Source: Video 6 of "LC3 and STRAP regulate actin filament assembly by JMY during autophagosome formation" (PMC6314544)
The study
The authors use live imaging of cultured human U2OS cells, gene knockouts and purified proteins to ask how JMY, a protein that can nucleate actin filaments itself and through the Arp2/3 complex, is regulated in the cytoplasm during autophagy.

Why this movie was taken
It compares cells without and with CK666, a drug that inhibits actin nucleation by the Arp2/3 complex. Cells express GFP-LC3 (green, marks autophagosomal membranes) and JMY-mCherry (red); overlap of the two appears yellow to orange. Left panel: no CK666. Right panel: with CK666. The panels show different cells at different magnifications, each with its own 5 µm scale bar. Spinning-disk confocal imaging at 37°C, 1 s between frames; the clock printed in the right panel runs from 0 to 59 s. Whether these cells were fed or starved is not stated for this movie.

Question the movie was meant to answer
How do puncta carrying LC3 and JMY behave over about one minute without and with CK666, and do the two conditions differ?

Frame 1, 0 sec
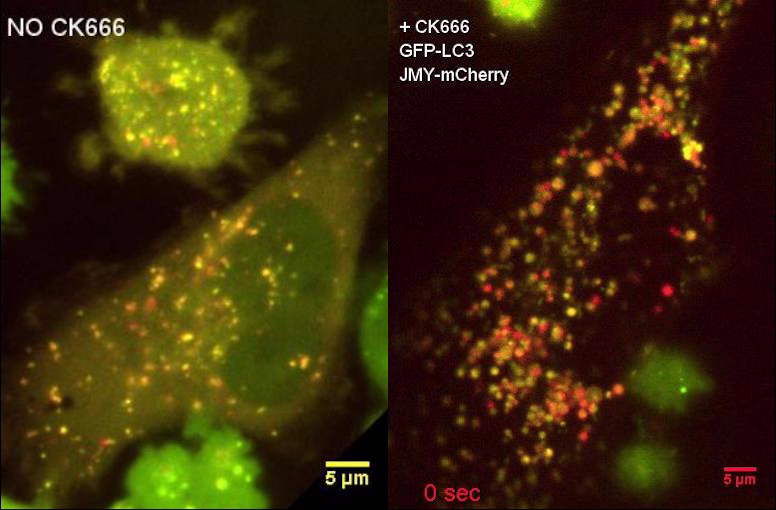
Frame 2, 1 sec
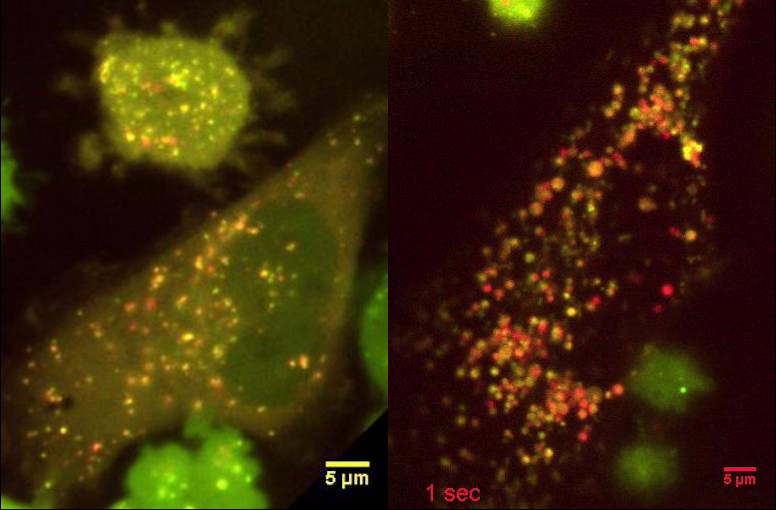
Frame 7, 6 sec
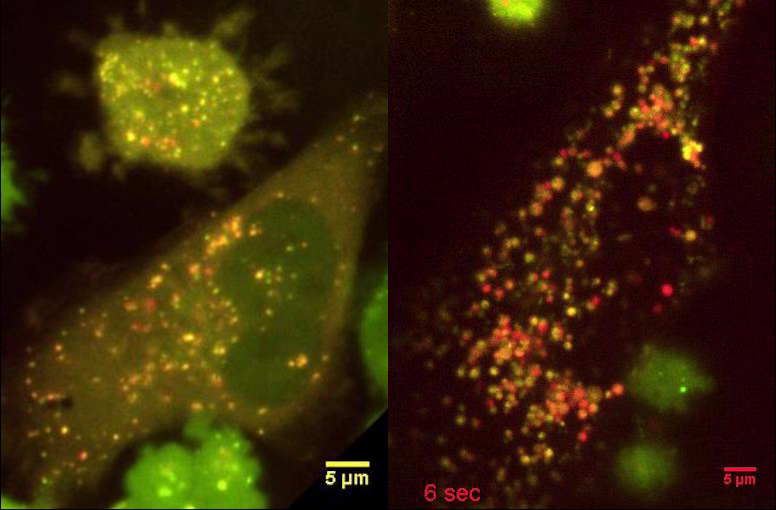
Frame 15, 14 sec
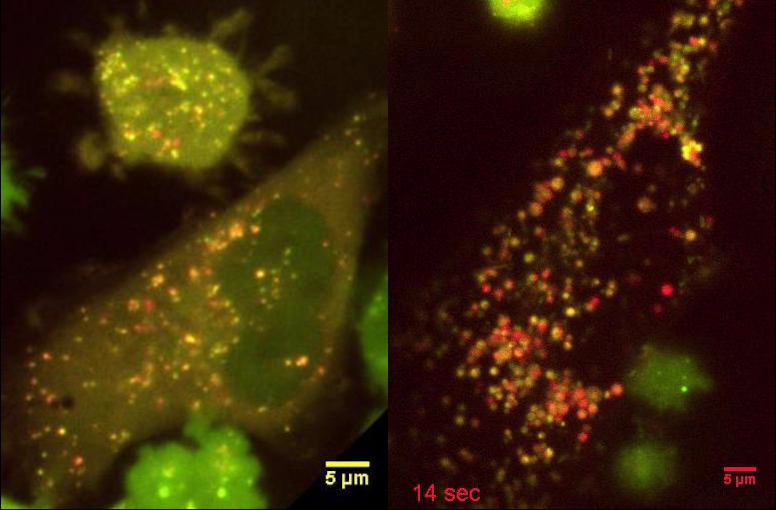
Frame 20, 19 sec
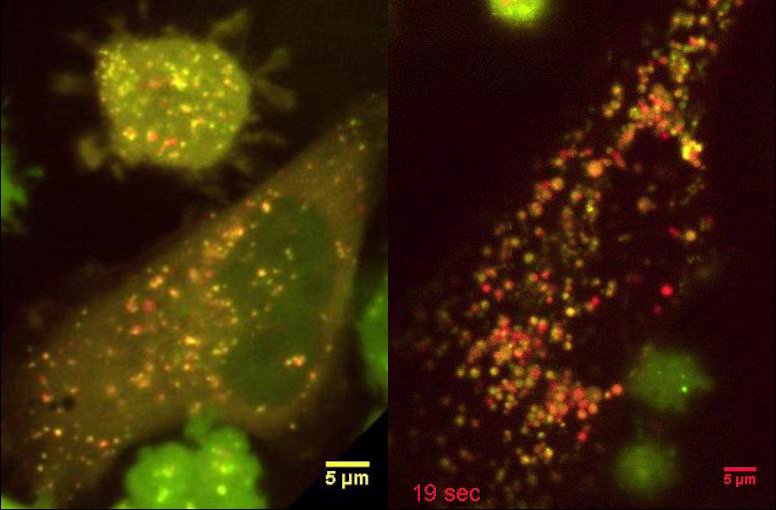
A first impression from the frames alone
JMY and LC3 are sorted unevenly among compartments, with LC3-poor clusters and an LC3-rich clump side by side. Seen: large compartments in the clusters carry relatively more JMY signal, isolated smaller puncta carry more LC3, an irregular LC3-rich clump sits next to a JMY-rich cluster, and one bright round body with a fainter satellite carries almost only JMY. These differences persist for the whole minute. Established: GFP loses fluorescence in acidic lysosomes while mCherry is more resistant. Inference: some JMY-rich, LC3-poor bodies may be acidified autolysosomes that took in both proteins, rather than membranes with active JMY on their surface. That would change how JMY-LC3 overlap and immobility are read. JMY condensates or LC3-independent membranes are alternatives.

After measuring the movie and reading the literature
JMY-rich, LC3-poor bodies sit beside mixed puncta
In the one drug-treated cell filmed, compartments carry different and stable proportions of the actin regulator JMY and the autophagy marker LC3; the paper already describes mixed and JMY-only compartments, and nothing in the movie tests whether the JMY-rich ones are acidic lysosomes.

Part of the observation fails and part holds, and the proposed cause cannot be tested here. Clusters as such are not JMY-rich: when clusters were found by position alone, none of nine settings separated them from other puncta. Three clusters chosen by eye are redder, but they were chosen for that. What holds, in one CK666-treated cell with 266 puncta, is that compartments differ in their JMY-to-LC3 ratio (24 above twofold, 5 above fourfold) and keep it for the minute (rank correlation 0.94). Larger bodies lean weakly toward JMY (rho 0.33). A simulated uniform-ratio cell put through similar colour compression shows almost no spread, so the codec does not create the differences. The lone body is about six times redder than green; the clump is roughly equal in both channels, partly clipped, and LC3-rich only beside its neighbour.

CK666 is not needed: the untreated panel and Videos 1, 2 and 5 show unequal ratios too, although the size trend is absent in fed Video 1 and late Video 2.

The acid reading needs a lysosome or pH marker, which this movie lacks. Supporting it, the paper shows JMY-GFP on Lamp1 bodies of similar appearance. Opposing it, starved cells were imaged in bafilomycin, which should block acid quenching, though this cell's state is not given; JMY-GFP remains bright on round bodies; and an earlier paper found no significant JMY overlap with lysosomal markers.

The simplest reading is the paper's own: LC3-poor JMY bodies coexist with JMY/LC3 membranes. In one fed cell 41 of 56 puncta are red-rich. But I cannot call the red bodies STRAP bodies. In the starved cell, STRAP follows red brightness, and once that is held fixed redder bodies carry less STRAP, not more. Their identity is therefore inferred, at about 55%.

A side result in one cell: in starved Video 2, one cluster of JMY bodies loses about four-fifths of its green while red stays. The paper appears to use this cell to illustrate JMY puncta without LC3 (match by outline, inference). Bleaching of a trapped pool is the plainest cause. The effect is weak in Video 1 and little or absent in Video 5 and Video 6, so it is no more than a caution about when such bodies are scored.

Deciding tests: Lamp1 or a pH sensor with STRAP in the same CK666 cell, swapped fluorophores, stated bafilomycin, and a green-light dose series. The finding is ordinary and mostly covered by the source paper.

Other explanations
(1) Acidified autolysosomes with quenched GFP, about 20%. For: JMY-GFP overlaps mCherry-Lamp1 in large round clustered bodies (Fig. S5D) that resemble those here; starved red-rich bodies are relatively STRAP-poor; GFP quenching with mCherry persistence is established. Against: starved cells were imaged in 100 nM bafilomycin A (Methods), which should neutralise lysosomes, if this cell was so treated; JMY-GFP, itself pH-sensitive, is bright on round bodies in Video 3. Not tested here.
(2) Non-acidic endolysosomes or sealed bodies with a trapped or depleted GFP-LC3 pool, about 20%. For: Video 2 JMY bodies lose green while red stays. Against: red bodies in Video 6 lose green no faster than others.
(3) Condensate or overexpression aggregate, about 4%: round shape fits; untested.
(4) Overlap, saturation or codec alone, about 1% for the overall spread: excluded by the null and the unsaturated subset, though clipping affects the clump and eye selection explains much of the cluster effect.

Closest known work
Nearest, opened: PMC6314544, the source paper. Same cells and probes, distinct JMY/LC3 classes, Lamp1 association. Left as new: only a graded, minute-stable ratio with a weak size trend in one CK666 cell.
PMC4532831 (opened, passages): JMY reaches autophagosomes through its LIR; no significant colocalisation with cathepsin D or LAMP2, against the lysosome reading.
PMC3931630 (opened, passages): mCherry resists acid quenching and can be cut from its partner in lysosomes; same pitfall, other proteins.
PMC4207750 (abstract only): EGFP still emits weakly near pH 6; no JMY.
PMC6697732 (abstract only): the related factor WHAMM acts on autolysosomes.

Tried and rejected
Clusters redder in general: rejected by blind clustering, 0 of 9 settings significant. STRAP marking of red bodies in the starved cell: raw correlation explained by red brightness, reversed in the partial. Pure compression or saturation: rejected for overall spread. Redness linked to slower motion: flicker correlation -0.38 vanishes after size and brightness (0.02). Selective green loss in Video 6: none. Fixed-position and tracked traces in Video 2: bodies move in and out or tracks jump, so peaks were re-detected per frame. First script failed on syntax.

